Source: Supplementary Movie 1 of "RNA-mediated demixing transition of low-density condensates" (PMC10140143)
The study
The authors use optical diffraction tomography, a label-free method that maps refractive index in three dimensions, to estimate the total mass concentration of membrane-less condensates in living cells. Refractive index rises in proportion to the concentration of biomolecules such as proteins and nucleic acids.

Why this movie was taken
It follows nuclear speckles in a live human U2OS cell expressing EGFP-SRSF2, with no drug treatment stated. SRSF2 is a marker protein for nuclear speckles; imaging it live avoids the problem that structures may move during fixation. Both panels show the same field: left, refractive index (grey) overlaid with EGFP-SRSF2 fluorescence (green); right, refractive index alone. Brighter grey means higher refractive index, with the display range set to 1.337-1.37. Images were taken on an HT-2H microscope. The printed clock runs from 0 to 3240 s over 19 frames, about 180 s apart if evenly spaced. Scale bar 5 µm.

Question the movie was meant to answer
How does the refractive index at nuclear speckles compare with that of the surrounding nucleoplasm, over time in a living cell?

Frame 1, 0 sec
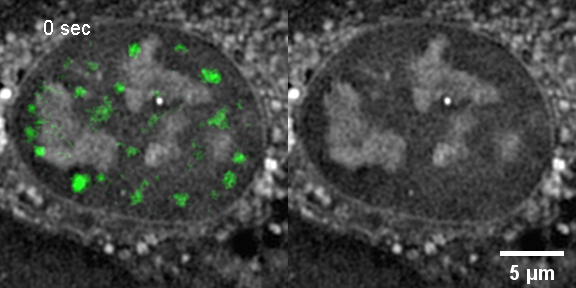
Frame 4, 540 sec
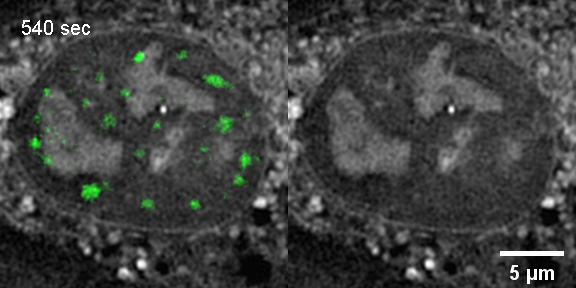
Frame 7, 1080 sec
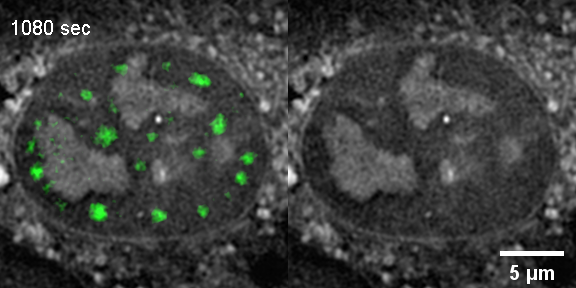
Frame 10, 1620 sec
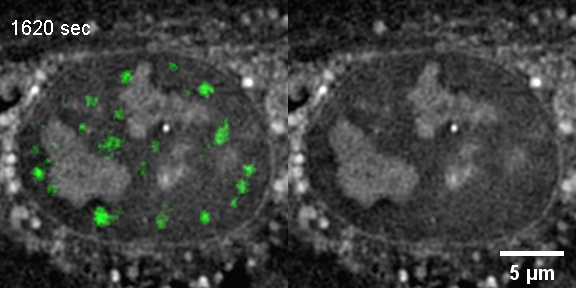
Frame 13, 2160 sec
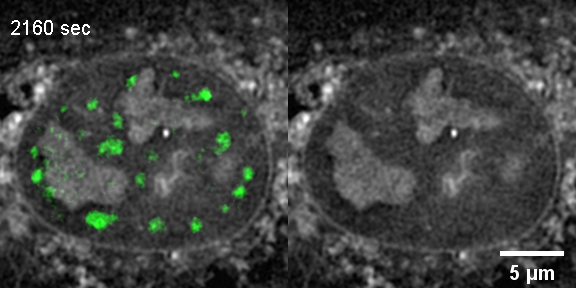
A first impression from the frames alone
Very high-index intranuclear dot without SRSF2 stays next to the nucleolus. Seen: one compact dot is far brighter than nucleoli in nearly every frame and keeps close to the same nucleolar edge as the nucleus turns. No background entry explains it. Inference: it could be a nuclear lipid droplet, a compact protein inclusion, or a cytoplasmic granule in a narrow envelope channel. Its stable position argues against free diffusion and suggests tethering or confinement.

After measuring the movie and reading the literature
A dense dot rides with the nucleus
In one filmed living human cell, one half-micrometre dot denser-looking than the nucleoli stays near one nucleolus for 54 minutes, but it wanders about as much as ordinary nuclear speckles do, so it need not be attached, and what it is made of was never tested.

What is not known comes first. No label or depth series identifies this dot, so its composition, and whether it lies in the nucleoplasm or in an envelope channel, are untested. The one test of attachment that the movie allows came out against it.

The observation is sound, for one dot in one cell. It is present in 19 of 19 frames and reaches the display ceiling (index 1.37) in 17, against about 1.351 for nucleolus and 1.344 for nucleoplasm. A fit gives a peak near 1.366-1.379 and a width near 0.45 um, close to the authors' 0.44 um reliability limit. Its core shows almost no SRSF2, though a speckle is 0.47-0.58 um away in frames 1-2.

It moves with the nucleus: 3.7 um across the image and about 13-15 degrees of turning, while staying within 0.22 um of its mean position relative to the upper nucleolus. That rules out a fixed optical fault and makes an outside granule unlikely.

The first reader inferred tethering or confinement. Confinement is seen; tethering is not supported. In the nuclear frame the dot's spread (0.165 um) falls within that of 11 SRSF2 speckles (0.15-0.30 um), and 5 of 11 speckles move less over 24 minutes. Measuring the dot against its nucleolus barely reduces its motion (0.084 to 0.078 um2), while that nucleolus moves only 0.009 um2. The short-step motion is below all 11 speckles, but speckle shape changes inflate theirs.

Similar bright dots appear by eye in 3 of 15 single-slice U2OS nuclei opened: Movie 1, Fig. 2a and arsenite-treated Fig. 2d. The other matching EGFP-SRSF2 cells, Fig. 2b and two in Fig. S3b, have none. Movie 2 has only a weak early dot. The paper shows but does not discuss them. Its heterochromatin label fits poorly, since measured heterochromatin is less dense than nucleoli.

A lipid-type body is my best guess at 55%. U2OS cells make nuclear lipid droplets, but in the nearest opened paper, PMC7266991, after oleate feeding. A review calls such droplets rare in common lines. A dense protein or chromatin inclusion (28%) suits the Fig. 2a dot that survives fixation. An organelle in an envelope channel is possible: Fig. S11 has ER-marker puncta inside a nuclear outline, though faint in index.

What remains new is small: a label-free 54-minute track of one unidentified dense nuclear dot. A z-view of the original tomogram, then lipid dye with emerin and PML, would settle it.

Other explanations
1. Compact protein/RNA or chromatin inclusion, 28%. For: speckle-like confinement, nucleolar neighbourhood, Fig. 2a dot persists after immunostaining. Against: measured heterochromatin is less dense than nucleoli (86.8 v 100.4 mg/ml, NIH3T3), while this dot far exceeds nucleoli. Untested: marker labels.
2. Non-lipid cytoplasmic organelle in an envelope invagination, 11%. For: Sec61-beta puncta inside one U2OS nuclear outline; thin strands in the averaged nucleus. Against: RI at those puncta looks faint; only 7 of 255 cytoplasmic detections saturate. Untested: lamin/emerin.
3. Granule above or below the nucleus, or debris, 5%. For: no depth data. Against: follows nuclear shift and rotation to about 0.2 um over 19 frames, in a slice with in-focus nucleoli.
4. Optical or reconstruction artefact, 1%. Against: 3.7 um shared motion. The dark halo may be ringing.
Separate claim, attachment to the nucleolus rather than ordinary nuclear confinement: about 15%, after a check.

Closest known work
Nearest opened: PMC7266991 (passages): nuclear lipid droplets in U2OS, some PML-coated, some on emerin-positive nucleoplasmic reticulum. Same cell line and candidate body; differs in oleate, fixation and lipid dye. Left as new: only a label-free 54-min track of one unidentified dense dot near a nucleolus in a cell with no stated oleate.
PMC8846306 (passages opened): review; such droplets rare in common lines, abundant in oleate-fed U2OS.
PMC6922317 (passages opened): tomography of lipid droplets; nuclei, nucleoli and droplets rotate together in mouse stem cells; droplets not said to be nuclear.
Not opened, search abstracts only: PMC10133345 (liver: nucleoplasmic droplets and droplets in invaginations), PMC6349838 (hepatocyte nuclear droplets), PMC6679011 (tomography of nucleoli).

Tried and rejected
Camera-fixed artefact: rejected by shared 3.7 um motion. Tethering to the nucleolus: tested against 4 landmarks and 11 speckles; dot motion is speckle-like at long lag (5 of 11 speckles lower), so dropped as a claim. The first registration's rotation stuck at zero in some frames; repeated, similar result. Small-window lag correlation at the dot fell to 0.31-0.41; residual motion may explain it but this was not shown, so it is reported as unfavourable and not relied on. Cytoplasm mask correlation (0.45-0.59) is not a clean control: cytoplasm also kept correlation. Cytoplasmic size comparison is weak because granules touch. In Movie 2 the threshold also picked many cytoplasmic granules, so that dot was judged by eye. Depth: not testable from single slices.

